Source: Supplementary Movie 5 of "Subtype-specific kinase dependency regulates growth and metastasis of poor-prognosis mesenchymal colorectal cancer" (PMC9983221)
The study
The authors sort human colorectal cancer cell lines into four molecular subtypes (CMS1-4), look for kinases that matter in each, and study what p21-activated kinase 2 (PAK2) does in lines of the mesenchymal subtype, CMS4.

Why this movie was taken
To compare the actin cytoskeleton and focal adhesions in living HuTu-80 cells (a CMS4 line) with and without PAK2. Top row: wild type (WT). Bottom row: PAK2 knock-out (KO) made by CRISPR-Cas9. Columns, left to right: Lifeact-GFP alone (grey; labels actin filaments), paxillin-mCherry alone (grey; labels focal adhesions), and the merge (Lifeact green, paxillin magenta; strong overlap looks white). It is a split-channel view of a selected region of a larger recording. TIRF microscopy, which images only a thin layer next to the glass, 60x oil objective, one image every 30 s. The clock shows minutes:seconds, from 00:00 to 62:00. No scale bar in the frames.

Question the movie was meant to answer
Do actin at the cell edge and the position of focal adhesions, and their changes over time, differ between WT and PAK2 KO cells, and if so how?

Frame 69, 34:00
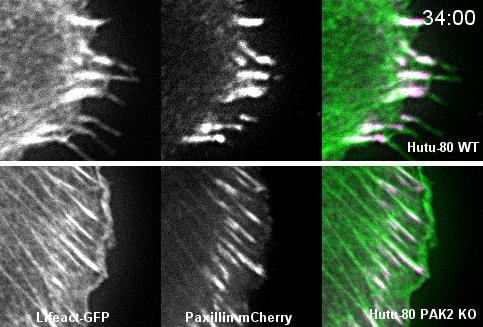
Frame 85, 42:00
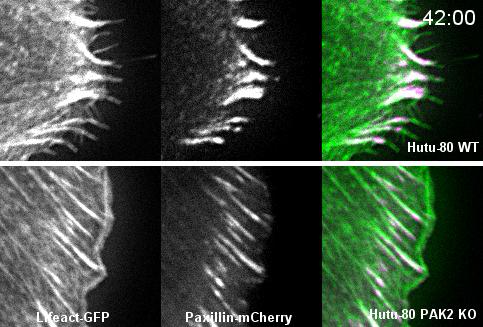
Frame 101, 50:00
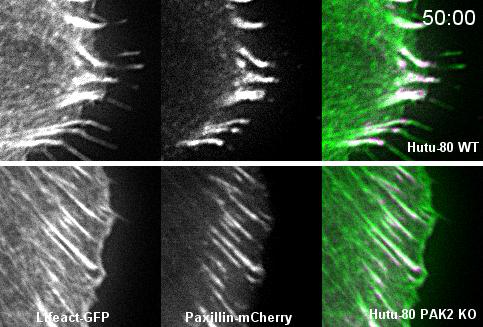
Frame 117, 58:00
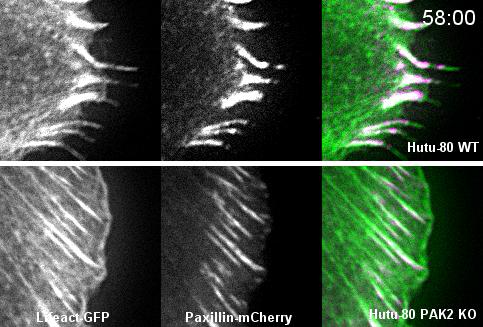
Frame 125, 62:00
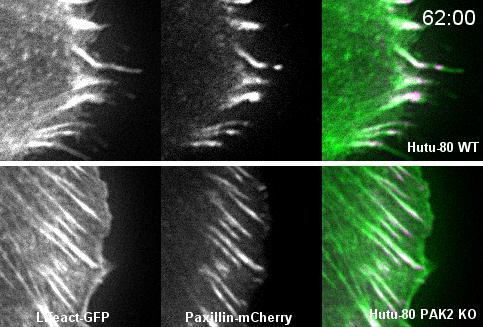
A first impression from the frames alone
The curved adhesion later gains another outlying contact, which moves in two slip-and-hold bouts. Frames: a faint spot appears at about 50:30, slips inward, slows as it brightens by 52:30, slips again from about 55:30, then holds its place, compact and bright, by 61:30 while actin still extends beyond it. Inference: the contact may switch between slipping on retrograde actin and gripping the glass (a molecular clutch with load-and-fail behaviour). The same axis may also be reused for successive outward anchors, so an existing adhesion and its bundle could bias where the next one forms.

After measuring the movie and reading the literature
A filopodium's foothold moves inward in two bursts
In one wild-type cancer cell, one small grip point on a finger-like protrusion moved quickly towards the cell, crept while it brightened, dimmed as it moved quickly a second time, and then almost stopped; why it did so was not tested.

First, what is missing. Nobody measured actin flow or force here, and no independent cell repeats the event. The full two-burst motion was found in 1 of 3 long-lived outlying contacts of one wild-type cell.

That one contact is real. It appears faintly at 50:00 on a filopodium beyond the curved adhesion. It moves inward at about 0.95 um/min for a minute, creeps at 0.11 um/min for five minutes while paxillin accumulates, shifts again at 0.34 um/min from 56:00 to 58:00, and then almost stops. Both edges take part in the second shift. A stepped path fits better than a smooth one: none of 150 simulations with independent noise matched it, but with autocorrelated noise the support is p=0.015. Stage drift along the axis is negligible, the curved streak beside it is steady, and neighbouring signals are level when the contact dims. One neighbouring streak end also tends inward, noisily, so some local pulling back of the edge cannot be excluded.

Paxillin signal fell by about 60% from frame 113 to 115 and then recovered. A foothold that weakens, slips and rebuilds fits. So does one foothold breaking down as another forms just inward, since images are 30 s apart. Speed and brightness do not correlate over the whole track (-0.16, p=0.47), so the reader's clutch is plausible but untested.

The repeats speak against a general rule. Contact 1 looks stepped, but a second burst is not supported (p=0.22). Contact 3 seemed stepped by centroid, but its edges show one small outer shift followed by inward growth. The knock-out cell had no outlying contacts of four frames or more against eight detections in WT, one cell each, without a positive control in the knock-out. MDST8 could not be tested.

Reuse of an axis is a single pair, born about 0.4 um and 37 min apart. The crude birth count found no enrichment (2 of 8) and cannot stand in for a proper test.

The passages, Fig 4 and Fig S3 do not show this track. Filopodia adhesions that become focal adhesions are already described, as is slowing of actin flow where adhesions form. What remains new is one carefully measured track.

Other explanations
Exclusive shares with the best reading (60%).
1. One contact disassembles as another assembles just inward: about 25%. For: dimmest at frame 115, elongated at 116. Against: signal never disappears and both edges move progressively; not excluded at 30 s.
2. The filopodium or local cell edge pulls back and carries the contact, without any change of grip: about 10%. For: one neighbour end also tends inward, two neighbour ends draw back by fixed threshold, filament shape changes. Against: curved streak at its base is steady and the other two ends show no significant motion.
3. Smooth slowing plus correlated measurement noise: about 3% (p=0.015).
4. Drift, focus or display artefact: about 2%. Axial drift is negligible, and neighbour intensity is level through the dip.

Axis reuse is a separate claim, 1 pair: contacts 1 and 2 were born about 37 min apart and about 4 px (0.4 um) apart after stabilisation when the first visible frames are compared. A sticky place on the glass, a persistent filopodium direction, or chance explain it as well. By the crude base score 2 of 8 births had an adhesion at the nearest edge, against 0.32 of filopodial pixels: no enrichment. The score called contact 2 negative, so it is insensitive, and it is not the axis test needed.

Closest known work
Nearest opened: PMC6345628 (passages read): live imaging in which filopodia adhesions give rise to nascent and then focal adhesions, with a paxillin-in-filopodia movie in U2OS that I did not view. Same: paxillin-bearing filopodium contact. Left as new: a measured two-burst inward track with a paxillin dip, in 1 contact.
PMC4167701 (opened, passages): growth kinetics of filopodia shaft beta3-integrin adhesions in fibroblasts; differs in cell, marker and no two-burst track seen.
PMC5146291 (opened, passages): in breast cancer cells talin moves along filopodia, accumulates at stabilised tips, and a talin patch resembling a focal adhesion follows; no two-burst track seen.
PMC5651867 (opened, passages): a second filopodial extension starts from an adhesion at the first tip; near the axis-reuse idea, but it is outward and changes direction.
PMC2535565 (opened, passages): actin flow slows within seconds of new adhesions forming; lamellipodia, flow measured.
PMC6689027 (opened, passages): rearward movement of myosin X patches and myosin IIA/formin-dependent filopodia adhesion.
PMC2910478 (opened, passages): paxillin on stationary filopodia.
PMC8007706 (abstract only): inward-sliding focal adhesions with enhanced paxillin dissociation in a beta3-integrin mutant.
Load-and-fail filopodia models and reversible tip tethering are recalled from memory; I saw the tethering paper only in reference lists.

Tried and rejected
Drift, focus, global dimming and simple smooth slowing were tested as explanations of contact 2; the last keeps p=0.015 under autocorrelated noise. Speed-brightness rule: not supported in contact 2; contact 1 -0.49, p=0.047, but -0.36, p=0.20 without its first three points. Repeat in contact 1: not supported. Repeat in contact 3: centroid fit supportive, edge tracking not (outer edge one step, AR p=0.02-0.04; inner edge p=0.12-0.21; the midpoint fit crashed and has no result). Axis enrichment: not supported by a crude score. MDST8 detections discarded. The 8 short and long WT detections were not each checked by eye. Debris track unreliable after about frame 120.

